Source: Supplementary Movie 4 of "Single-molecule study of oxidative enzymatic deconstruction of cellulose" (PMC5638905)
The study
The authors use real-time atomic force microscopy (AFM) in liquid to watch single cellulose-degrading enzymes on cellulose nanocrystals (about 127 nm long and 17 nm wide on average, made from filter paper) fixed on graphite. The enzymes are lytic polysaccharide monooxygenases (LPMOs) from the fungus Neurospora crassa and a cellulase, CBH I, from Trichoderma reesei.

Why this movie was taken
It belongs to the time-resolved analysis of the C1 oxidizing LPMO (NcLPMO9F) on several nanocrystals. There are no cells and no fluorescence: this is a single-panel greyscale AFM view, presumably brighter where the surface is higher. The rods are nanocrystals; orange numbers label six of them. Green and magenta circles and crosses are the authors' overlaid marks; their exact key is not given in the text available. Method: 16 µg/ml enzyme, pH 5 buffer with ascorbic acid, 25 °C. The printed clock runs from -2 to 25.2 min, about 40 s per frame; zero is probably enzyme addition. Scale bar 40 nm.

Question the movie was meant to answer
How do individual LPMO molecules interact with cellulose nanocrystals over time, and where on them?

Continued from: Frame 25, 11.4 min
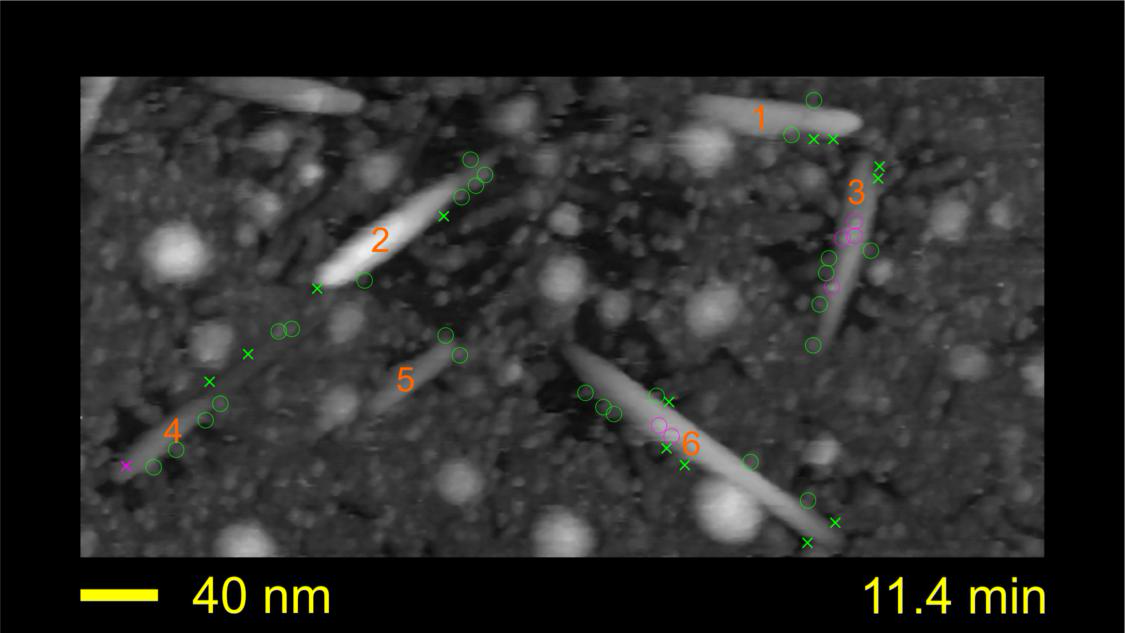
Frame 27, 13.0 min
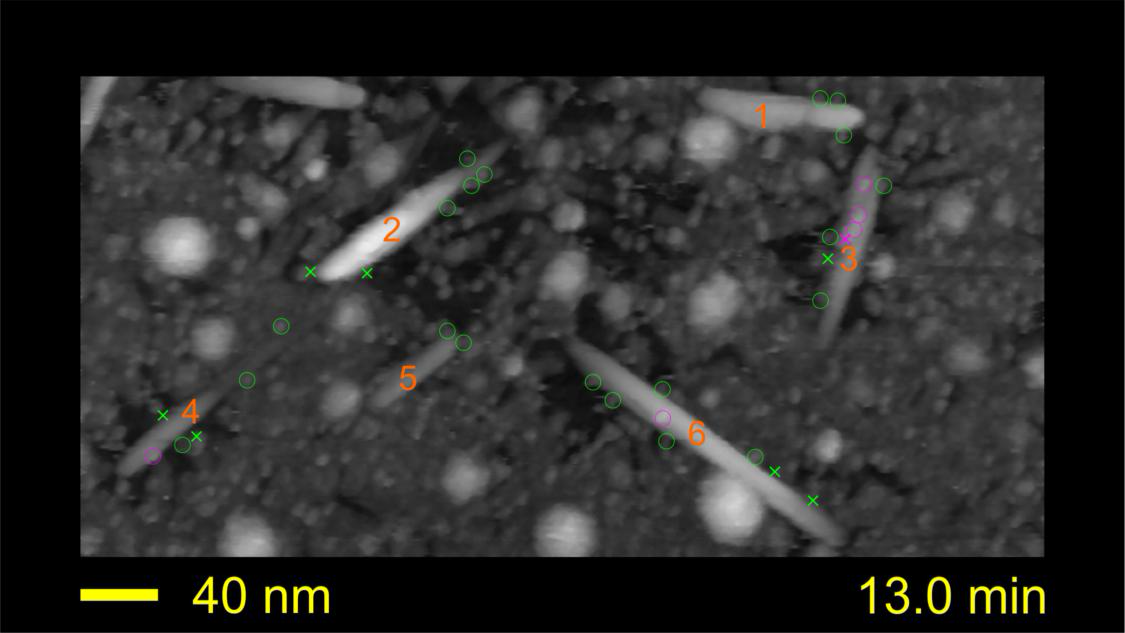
NcLPMO9F is now leaving the cellulose faster than it lands: marked molecules fall from 32 to 26 by 12.2 min and to 25 by 13.0. The first drop comes from release, with about 16 leaving and 10 arriving. Exchange then slows to about 8 out and 7 in. With no evident cutting, this looks like fluctuation in reversible binding, though fewer good sites or enzyme lost to graphite remain possible.

My hint of firmer upper-face contact now looks weak, because three of six molecules there leave by 12.2 min, including both on crystal 6, matching about half lost at the margins.

Favoured sites gain support. Crystal 5's upper end loses both molecules and regains two in nearly the same places one scan later, and crystal 6's crown and the margin near its upper end also refill. The group at crystal 2's tapered end drops to three, then recovers to four, while its other end empties. At crystal 1's notched end, three molecules hold across both scans.

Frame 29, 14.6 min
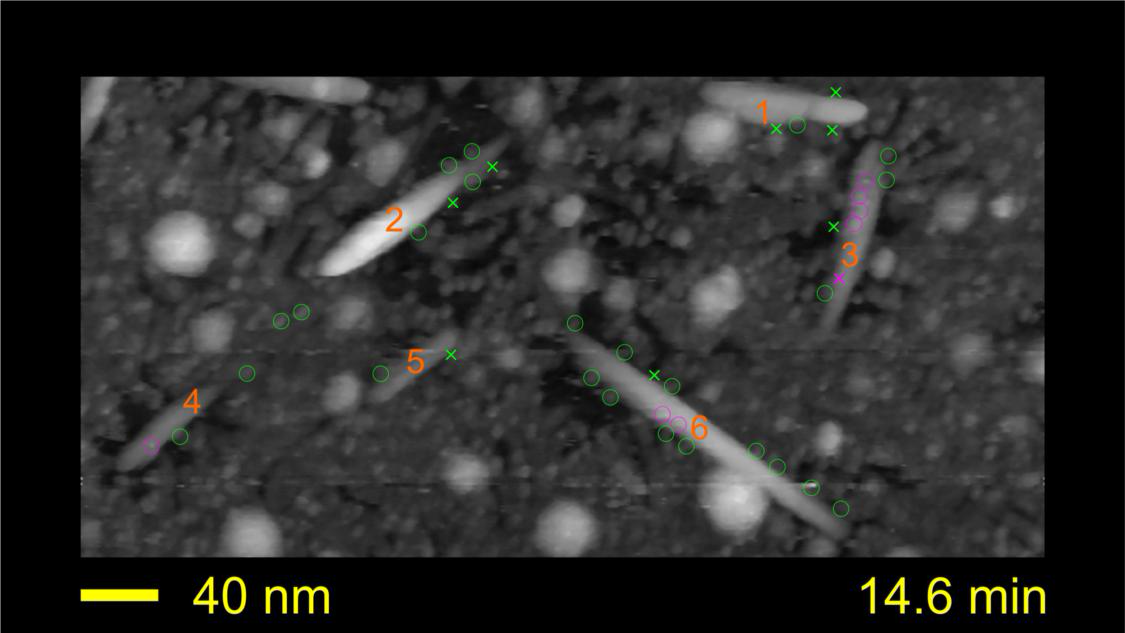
NcLPMO9F is building up on the cellulose again: bound molecules rise from 25 to about 29 at 13.8 min and 31 at 14.6, as roughly ten arrive per scan while six and then nine leave. This rebound makes lasting loss of sites or free enzyme, which I left open, a less likely cause of the earlier fall.

The gain is nearly all on crystal 6, which goes from six to seven to thirteen, with four molecules now lining one margin of its lower half. Two of these refill places vacated at 13.0 min, though one lies on a scan streak. Clustered arrivals could reflect locally accessible chains, or chance on a long crystal.

On its crown, one molecule leaves and another appears about 9 nm away; the first place then refills while the second stays occupied. Both are therefore separate usable sites, although an initial slide remains possible.

Crystal 1's notched end falls from three to four to one, so that hold was temporary. No crystal is visibly cut.

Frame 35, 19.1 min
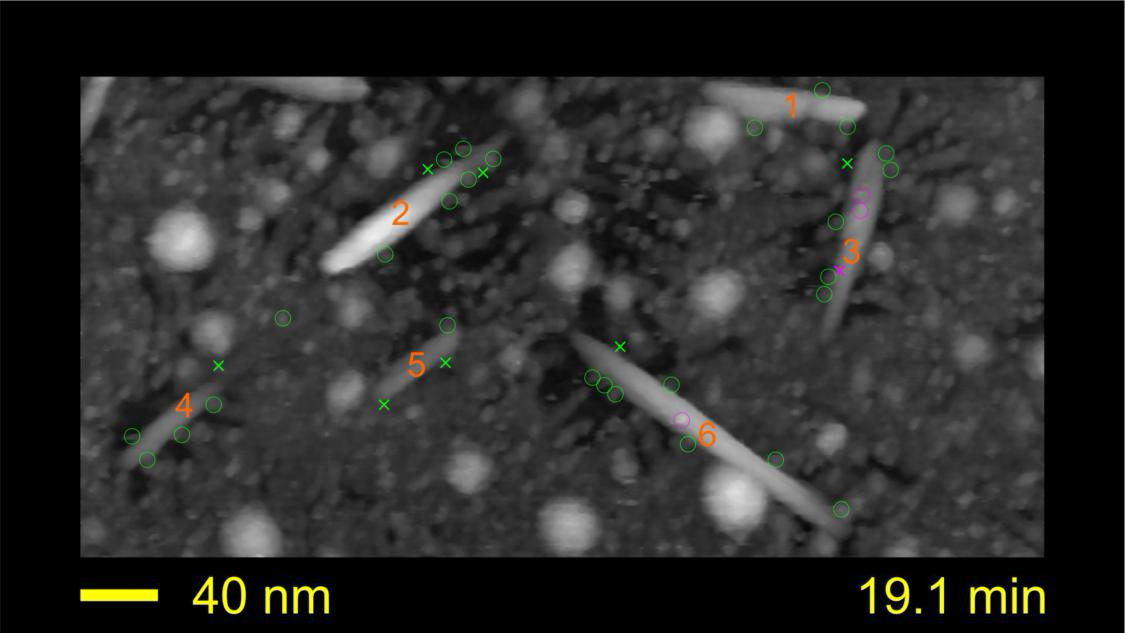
NcLPMO9F surges on the cellulose and then falls back within this interval. About 30 molecules are bound at 15.3 min, 36 at 16.1, 33 at 16.9 and 39 at 17.6, the highest count so far. By 18.4 about 16 have left and only six arrived, and 30 are bound at 19.1. Five of the six crystals lose molecules in that one gap, so release was not local; chance or disturbance by the tip could explain it.

Crystals take turns. Crystal 6 goes from thirteen to eight, up to fourteen at 16.1, then down to between six and nine, so its clusters are temporary. Crystal 5 rises from one to five by 17.6 min and falls back to one. Crystals 1 and 2 each gain two.

Stay times now clearly spread out. One molecule is marked at the same place on crystal 4's thin arm in every scan here, and at crystal 5's upper end from 15.3 min, although unseen exchange is possible. A visitor to crystal 2's lower end is gone one scan later. Long stays need not mean catalysis: another AA9 LPMO stayed equally long whether or not it was active [PMC12699106], and one given hydrogen peroxide cut about eight times a second [PMC8528726], so short visits could suffice.

Along one margin of crystal 2's tapered end, four molecules line up about 10 nm apart by 16.9 min, and three remain. Loosened chains there are a plausible cause. No crystal is visibly cut.

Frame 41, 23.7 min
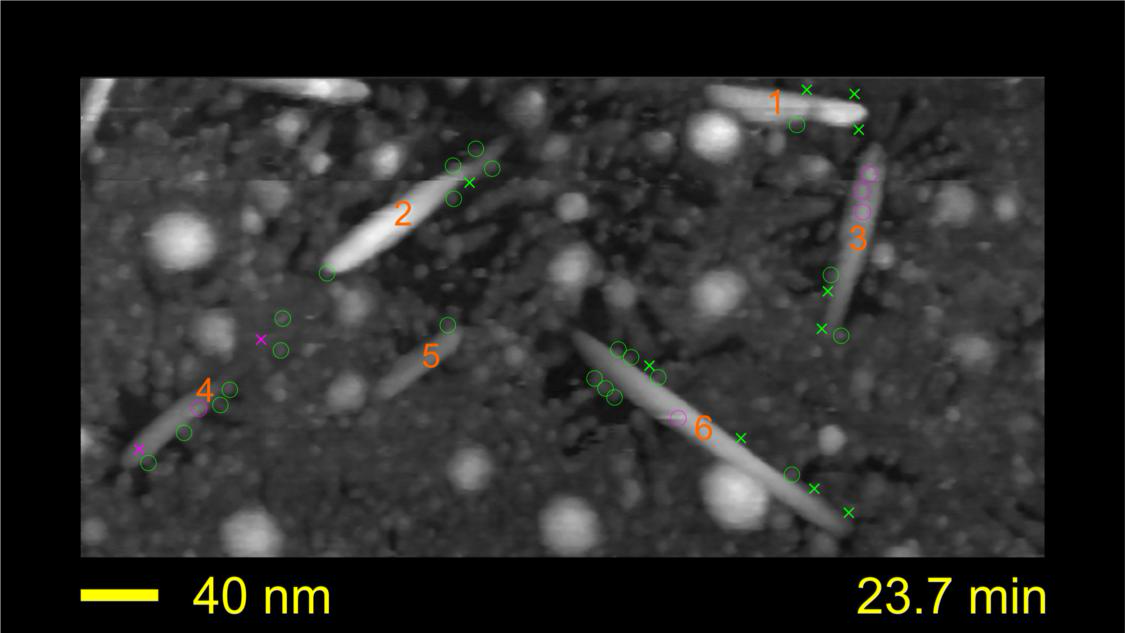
NcLPMO9F keeps reusing particular places on the cellulose while total binding dips and partly recovers: 32 molecules at 20.6 min, 23 at 22.2 and 27 at 23.7, against 30 at 19.1. The best case for reuse is one margin near crystal 6's upper end, where three places about 7 nm apart each empty at some scan and then refill, so all three are occupied at both ends of the interval.

Crystal 6's crown shows how brief a cluster can be. Four molecules line it by 19.9 min; the outer two leave by 20.6 and the inner two by 21.4. Because departures run from both ends inward, release explains this better than a shared one-way slide. One molecule is back by 22.9 min. On crystal 3's upper face, sites also empty and refill.

Crystal 5's long-staying molecule had gone by 19.9 min, and its place is occupied again. The place on crystal 4's faint arm has now been marked in every scan since 7.4 min, about sixteen minutes, though exchange between scans could be missed. Crystal 1's sharper notch coincides with a mid-scan contrast shift, so it is not evidence of cutting.

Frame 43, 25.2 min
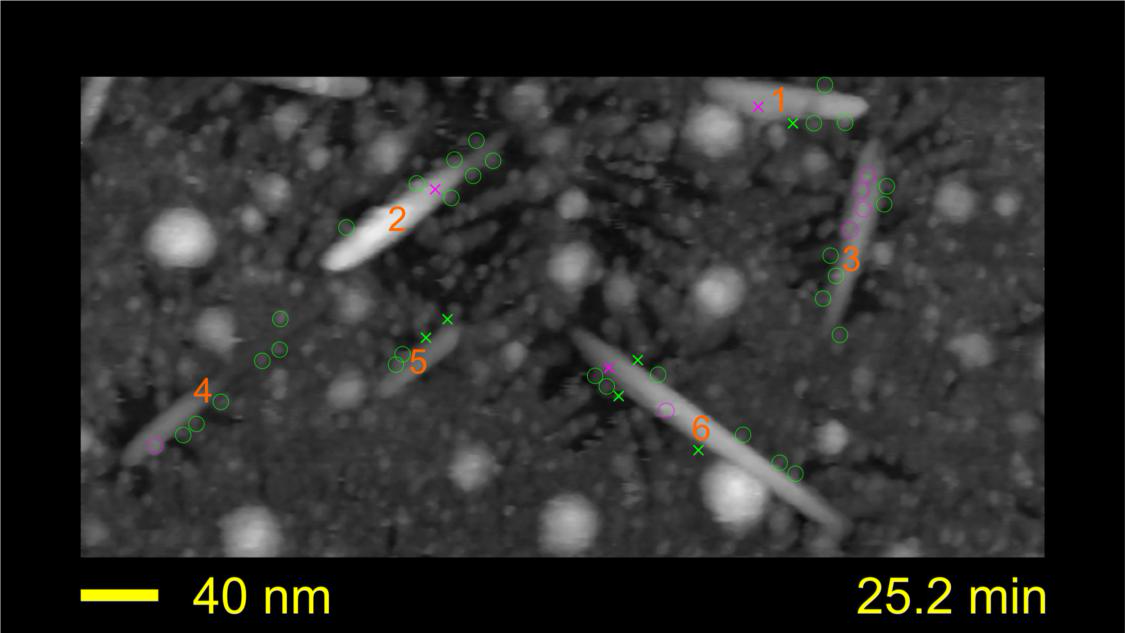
NcLPMO9F is accumulating on the cellulose again, from 27 bound molecules at 23.7 min to 33 at 24.5 and 36 at 25.2. That equals the count at 16.1 min and stays below the 39 at 17.6, so it fits the earlier swings and needs no new cause. Crystal 3 supplies more than half the gain, doubling from five to ten, with six at its margins and four on its upper face at the end. Oxidation might have loosened more chains there, but earlier peaks fell back, so chance remains possible.

Favoured sites hold up: in crystal 6's row of three, one place empties and refills while another empties. Enzyme also returns to a recently vacated place at crystal 2's tapered end, where five molecules now cluster. One place on crystal 4's faint arm has been marked in every scan since 7.4 min, nearly eighteen minutes, suggesting a very long stay or unseen exchange.

That arm now barely stands out from the surrounding layer. Its height above bare graphite is about the same as at 0.4 min, so it is being buried by a thickening layer, probably of adsorbed protein, and there is no sign that it was eroded. The other crystals also largely keep their shape. Scattered C1 cuts could still prepare their surfaces for CBH I, which this movie does not test.

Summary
NcLPMO9F binds cellulose crystals reversibly, which could let its reduced copper oxidize C1 of surface chains without pulling them out. No enzyme was marked at -2 or 0 min. Circles mark bound molecules and crosses recent departures, since crosses fall within about 2 nm of a circle from the scan before. Four had landed by 0.4 min and 23 by 3.5; the count then stayed around 22 until 8.4. It settled higher from 9.7 min, around 30 but swinging widely: 34 at 10.5, 25 at 13.0, a peak of 39 at 17.6, 23 at 22.2 and 36 at 25.2. The step up came as the gap between scans lengthened from about 30 to 47 s, so imaging may have contributed.

Single molecules exchanged throughout. About half of the visits appear in only one scan and about a tenth in five or more. The crystals took turns gaining and losing enzyme, so clusters were mostly temporary. Binding did not steadily open new sites, and upper faces did not hold enzyme longer than margins. No crystal was clearly cut or shortened. Crystal 4's thin arm faded because the layer around it rose. Chemical oxidation itself is invisible here.

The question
The movie answers this partly. Enzymes land, stay from under a minute to several minutes, leave, and return to nearly the same places more often than chance predicts. All four at 0.4 min sit at crystal margins, and margins still hold 30 of 36 at 25.2 min. Magenta marks, probably upper-face binding, appear from 3.0 min and are clearest on crystal 3 (13.0, 25.2). Crystal 2's tapered end is repeatedly occupied (9.7, 13.0, 25.2), as is crystal 1's notched half.

Sliding was never established, because exchange between scans looks the same. Tall crowns and the tip's width may bias where molecules are seen, and enzyme on graphite at a crystal's foot is hard to tell from enzyme on its side. Neither catalysis nor bond cutting is shown, and in another AA9 LPMO stay time did not depend on activity [PMC12699106].

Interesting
1. Enzyme reuses certain sites: three places about 7 nm apart on one margin near crystal 6's upper end emptied and refilled. Across all crystals, 37% of arrivals fell within 3 nm of a place emptied one to three scans before, against about 13% for random landing along the same edges. Loosened chains or exposed faces could cause this, but a molecule missed in one scan would also look like reuse. I am fairly sure of reuse, unsure of cause. Use faster scans and an inactive or copper-free enzyme.

2. Crystal 4's thin arm nearly disappears between 0.4 and 13.0 min, yet one place on it stays marked from 7.4 to 25.2 min. The other crystals and the bare graphite gaps sank by about as much relative to the layer between them, so the arm's height above bare graphite did not change. Burial by a thickening layer, probably adsorbed protein, is the better explanation; erosion is not supported. Confidence is moderate. Rinse, and repeat without ascorbic acid.

3. Small globules cover the graphite by 9.7 min, and by 25.2 some form rows. Enzyme is probably adsorbing to graphite, which would compete with cellulose. The dark gaps beside crystals 4 and 6 were there before the enzyme, so they are probably bare graphite that the layer never covered. Confidence is moderate for both. Image enzyme on graphite alone, vary scan direction, and try mica.

